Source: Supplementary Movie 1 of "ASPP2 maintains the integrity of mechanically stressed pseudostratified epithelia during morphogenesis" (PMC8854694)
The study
The authors use mouse mutants and imaging to ask what ASPP2, a protein of apical cell junctions, does in early embryonic epithelia. ASPP2ΔE4/ΔE4 embryos lack exon 4 of the gene and are described as null.

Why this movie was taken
To follow cells of the epiblast, the inner epithelium of the early post-implantation embryo, live. Left panel: wild type; right panel: ASPP2ΔE4/ΔE4. The mT/mG transgene labels cell membranes (confocal, 561 nm excitation); here membranes look dark on a light background. In the wild type, the apical side of the epiblast faces the central proamniotic cavity and the basal side faces outwards; an outer layer, the visceral endoderm, surrounds it. Magenta circles appear on some cells; the movie description does not explain them, but they are probably manual tracking marks. Methods give one time point every 7.5 min, for up to 10 h, with nine z-sections 3 µm apart around the midsagittal plane. No clock or scale bar is visible in the frames supplied, and the exact stage is not stated.

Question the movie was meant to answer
How do epiblast cells move and behave around division, and does this differ between the two genotypes?

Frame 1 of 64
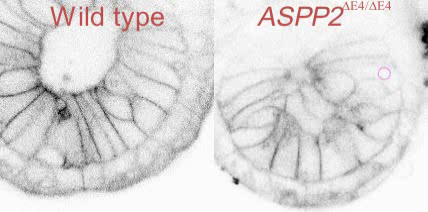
The epiblast is a pseudostratified epithelium: each cell is normally a tall, thin column with its apical end at the proamniotic cavity and its basal end toward the visceral endoderm. In such epithelia, nuclei usually travel apically before mitosis, the cell rounds up and divides beside the lumen, and the daughters lengthen again toward the basal side. Apical junctions and their actomyosin must hold neighbours together while this happens. ASPP2 sits at these junctions, so the mutant tests whether cells can still round, divide and re-insert without it.

In the wild type, wedge-shaped columns radiate from an open, smoothly bounded cavity. Membrane label is densest at their narrow apical ends, probably because many membranes converge there. A few broader, rounded profiles near the lumen could be cells in or near mitosis, but without a DNA marker this is a guess.

In the mutant, many cells are still elongated and an endoderm layer still encloses them, so the epithelium is not wholly lost. However, its centre holds irregular cell outlines and only a narrow, ill-defined space, suggesting that apical organisation is already disturbed. One large round cell near this centre may be preparing to divide. The circled cell lies toward the basal side; its fate is not yet known.

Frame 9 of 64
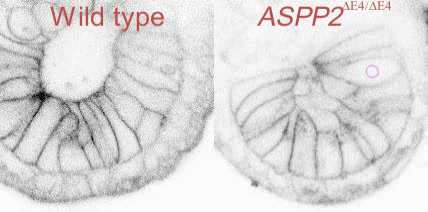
In the mutant, the marked cell is shifting its bulk from the basal side toward the apical centre, as expected if its nucleus is migrating before mitosis. Its distance to the apical point where neighbouring membranes converge falls by about a quarter in roughly 15 min, because each time point is held for four frames and only two 7.5-min steps have passed if they are consecutive. In wild-type E6.5 epiblast, nuclei move apically at about 1.1 µm/min (PMC3704669), so such a quick shift is plausible. The cell is now a broad spindle, still tapering to that point. Apical movement therefore seems possible without ASPP2, though the nucleus itself is unlabelled.

The large round cell beside it has become smaller and angular. It may have divided, but no furrow or daughter pair is visible, and leaving the focal plane would look similar. Polygonal outlines now fill more of the mutant centre, suggesting that cells crowd where a lumen should be.

The wild-type epithelium keeps a smooth, open cavity while its cells change shape. Below the lumen, a compact membrane patch gives way to rounded and wedge-shaped profiles, through either cell rearrangement or a change of plane.

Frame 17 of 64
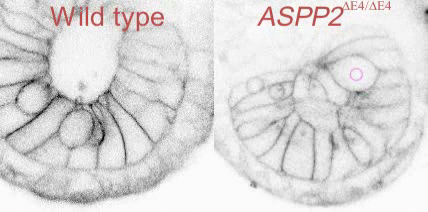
Cells in both genotypes are now rounding up, most likely for mitosis. In the mutant, the marked cell draws in its basal end, and neighbouring membranes meet behind it by mid-interval. Within about 15 min it swells from a spindle into a nearly round cell, still tapering to the apical convergence point. Null cells can therefore round; they presumably still generate the cortical tension and pressure this normally requires. This one has so far kept an apical connection.

In the wild type, the arched profile seen earlier beneath the lumen becomes a sphere by mid-interval and is still round one 7.5-min step later. That supports cell rounding over simple rearrangement, though a focal shift may contribute. A second sphere appears beside the cavity. Slender neighbours bow around the first sphere while the apical surface stays smooth, so the epithelium accommodates rounding without breaching. No furrow is visible in either genotype.

Two small round profiles newly visible among mutant columns could be cell fragments or sectioned processes; their origin is unclear.

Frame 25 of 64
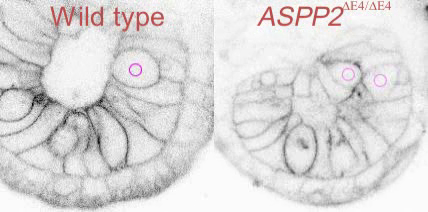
The marked mutant cell has divided, so ASPP2 is not essential for this cell to complete rounding and separate into two. Its two marked daughters are already apart by mid-interval, so cytokinesis fell within a single 7.5-min step and no furrow is caught. They start similar in size and lie roughly along the apical-basal axis: one keeps tapering toward the apical convergence point, while the other sits behind it on the basal side. Membrane is dense where they meet their neighbours, perhaps from folding or new contacts. If this plane shows the true axis, the basal daughter may have lost apical contact and would need to regain it.

Lower in the mutant, a column has become a large oval that still reaches far basally, possibly early mitotic rounding.

In the wild type, a newly marked cell appears as a large oval directly against the cavity, where only columns were visible one step earlier. It may have rounded quickly, entered the focal plane, or both. It is rounder one step later and undivided. The sphere below the lumen is replaced by two smaller profiles, suggesting division, though a focal shift could explain this too.

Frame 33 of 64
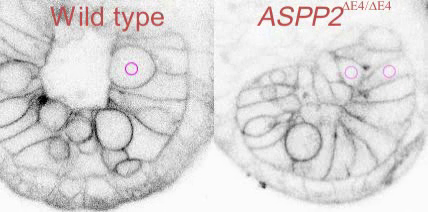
Wild-type and mutant cells both round by withdrawing their basal ends, but they round against different apical surroundings. In the wild type, the column beside the lower lumen pulls its bulk toward the cavity, leaving a narrow basal tail, and becomes a broad oval pressed against the lumen. The marked cell is still round and undivided, about 22 min after it was first seen. The lumen stays open. Several small round profiles appear beneath it; they could be daughters or sections through other cells.

In the mutant, the large oval becomes a sphere by mid-interval and stays round. Its basal edge lifts, leaving a thin membrane strand behind, while its apical edge stays almost in place. It faces crowded cell profiles, not a clear cavity.

The marked mutant daughters remain stacked and move slightly apart. The basal one is already lengthening: it becomes a wedge among elongated neighbours, broad basally, with a narrow inner end running toward dense membrane beside its sister. Early re-elongation therefore seems possible without ASPP2. Whether that dense membrane is an apical contact cannot be told. The apical sister remains a compact cell with no visible basal extension.

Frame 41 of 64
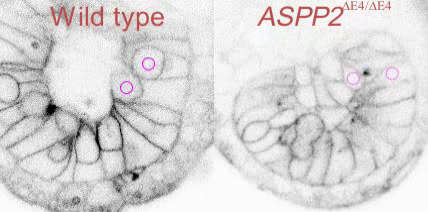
The marked wild-type cell has divided beside the lumen after staying round until at least mid-interval, about 30 min after it was first seen. Its two rounded daughters lie obliquely: one borders the cavity, while the other sits slightly basal and shows no clear apical contact in this plane. A daughter set back from the lumen is therefore not unique to the mutant; what matters is whether both sisters then span the epithelium again.

Below the lumen, a small rounded wild-type cell lengthens basally into a teardrop with its narrow end at the cavity. This fits a cell re-elongating after mitosis, although its division was not seen. The oval beside it becomes a straighter-sided column; division or a focal shift could explain this.

In the mutant, the sphere persists to mid-interval, then gives way to a lobed, waisted profile, probably a cell in cytokinesis along a roughly apical-basal axis. Blebbing or overlapping cells could look similar. The marked basal daughter is a column by mid-interval, its thin inner end passing its sister to dense membrane at the border of the central cells, where neighbouring columns also converge. This may be an apical contact, but no open lumen is visible there. Its apical sister stays compact, and the centre stays crowded.

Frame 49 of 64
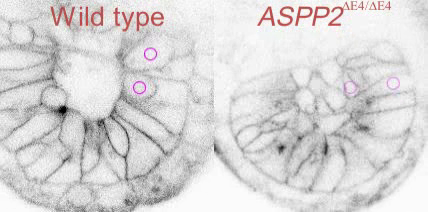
The wild-type epithelium is taking its newborn cells back into the columnar layer. The marked daughter that sat back from the lumen loses its roundness by mid-interval, then forms a wedge whose narrow tip reaches the cavity edge, only about 15 min after the daughters were first seen. Its apical attachment has been regained or, if a thin link lay out of plane, widened. Its sister stays round beside the cavity to mid-interval, then becomes slightly oval. An unmarked neighbour tapers inward between the two. Below the lumen, the straight-sided column becomes an oval and then a spindle, while the teardrop's bulk moves basally on a narrowing apical stalk, as expected of cells re-elongating.

In the mutant, the waisted cell gives way to two smaller profiles, supporting division, then to slender cells; a focal shift could contribute. The marked basal daughter remains a column, still tapering toward dense membrane at the edge of the central cluster. Its sister stays on its apical side as a narrowing, compact cell with no visible basal extension, so it is the apical daughter that most clearly departs from the wild type. Small, crowded cell outlines still fill the centre, and dense membrane gathers at scattered sites. Probably what fails is the return of apically placed daughters to full-height columns, perhaps because apical junctions do not hold them in line.

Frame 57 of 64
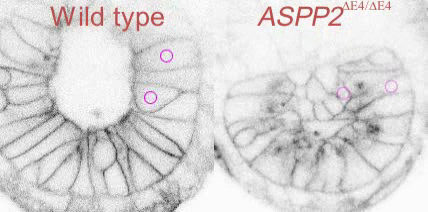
Both marked wild-type daughters now look like cells of the columnar layer, while the mutant's sisters drift slightly further apart. In the wild type, the first daughter broadens from a wedge into a column facing the cavity. Its sister stays rounded to mid-interval, then stretches basally into a tapering point while keeping a broad face at the lumen. The unmarked neighbour between them now appears as a full column, as if each sister had slotted in separately. The whole wild-type view changes sharply in this last step, so a shift of plane may exaggerate how suddenly these columns form. Below the lumen, a rounded cell appears, then shifts basally and narrows toward the cavity. The round cell beside the cavity is lost by mid-interval, through division or a focal shift.

In the mutant, the apical daughter is now a small profile built into the edge of the crowded central cells, less than half its width just after division and with no visible basal extension. The basal one remains an elongated column, bounded by dense membrane that converges at the border of this cluster; no open lumen is visible at its tip. The central cluster may therefore grow from apical daughters that do not regain basal reach. A slit-like space beside it is possibly a residual lumen. Membrane-rich patches now ring this centre; they could be misplaced apical contacts or folded membrane.

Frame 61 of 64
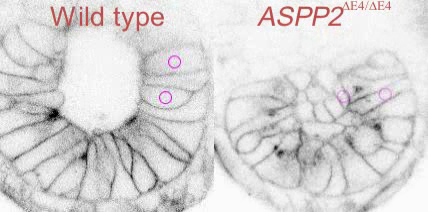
The wild-type epithelium is still settling its daughters into columns, while the mutant sisters stay unequally placed. In the wild type, the lower marked daughter moves its bulk slightly basally relative to the cavity edge and slims into a spindle that still reaches the lumen, so it keeps its apical attachment as it lengthens. Its sister holds position as a column. The rounded cell below the lumen gives way to slender profiles, by elongation or a focal shift, and the cavity stays open.

In the mutant, the basal daughter's bulk comes slightly closer to its sister, so their earlier separation was not steady. It remains a column whose narrow inner end meets dense membrane at the border of the central cluster, with no open lumen visible there. Its sister is a narrow cell on the cluster side of that membrane and still shows no basal extension. Nearby, two rounded profiles appear one behind the other among the columns. They could be daughters of an apical-basal division, two rounding cells or cells entering focus. The central cluster and its slit-like space persist, consistent with daughters accumulating apically instead of returning to the columnar layer.

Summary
The epiblast is a pseudostratified epithelium whose columns narrow at an apical cavity, round to divide and then lengthen again. The file shows 16 time points, each held for four frames; if they are consecutive 7.5-min steps, the movie spans about 1.9 h.

In the wild type, the marked cell was already rounded against the cavity when first seen at frame 21 (about 38 min). It divided between frames 37 and 41 (about 68–75 min). One daughter lay slightly basal, but its tip reached the cavity edge by frame 49 (90 min). Both daughters looked columnar by frame 57 (105 min), around a cavity that stayed open.

In the mutant, the centre was disorganised from the start. The marked cell moved apically by frame 9 (15 min), was nearly round by frame 17 (30 min) and had divided by frame 21 (38 min), roughly along the apical-basal axis. The basal daughter re-elongated within about half an hour, its narrow end reaching dense membrane at the border of the crowded centre. The apical daughter stayed compact, narrowed to less than half its width and joined the edge of that cluster, with no visible basal extension through frame 61, about 75 min after division. Null cells therefore round and divide, and at least one re-elongates; what probably fails is the return of apically placed daughters to the columnar layer.

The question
The movie answers partly. Cells of both genotypes withdraw their basal ends, round and divide; the marked mutant cell (frames 1–21) also shows the apical shift beforehand. These steps do not strictly require ASPP2. The difference follows division. Both wild-type daughters take columnar places at the cavity within about 30 min of being seen (frames 41–57), including the one born set back. The mutant sisters stay stacked, one a column and the other a small cell at the edge of the central cluster (frames 21–61).

Only one division per genotype is marked, single planes can hide thin apical or basal links, and the wild-type view probably changes plane before frame 57. The mutant centre was already abnormal at frame 1. The apical daughter's failure to re-insert is therefore well supported for this one cell over about 75 min, but a longer delay, its frequency and whether it causes the crowding are not resolved. Whether the basal daughter has a true apical contact is unknown.

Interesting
First, an unmarked neighbour came to lie between the wild-type sisters (tapering inward at frames 45–49, a full column at frames 57–61). Separate re-insertion could disperse clones and mix the epiblast; in intestinal organoids about 30% of sisters separate after cytokinesis (PMC5702049). Confidence is moderate, since the plane may have shifted. Sparse multicolour lineage labelling with full-depth tracking would test it.

Second, membrane-rich patches lay around the mutant centre, away from any clear lumen and often where columns converge (frames 33–61). Null cells may build misplaced apical contacts, or membrane may simply fold there. The patches are clear, but their identity is uncertain. Staining for Par3, ZO-1, F-actin and podocalyxin, or electron microscopy, would distinguish these.

Third, the mutant's outer epiblast border stayed smooth, with columns meeting it even while the centre was crowded (frames 17–61), so the defect may be mainly apical, with basal adhesion spared. Confidence is moderate, because neither basement membrane nor integrins are labelled. Laminin and integrin staining would test basal integrity, and restoring ASPP2 in mosaic cells would show whether keeping apical daughters in the layer is cell-autonomous.

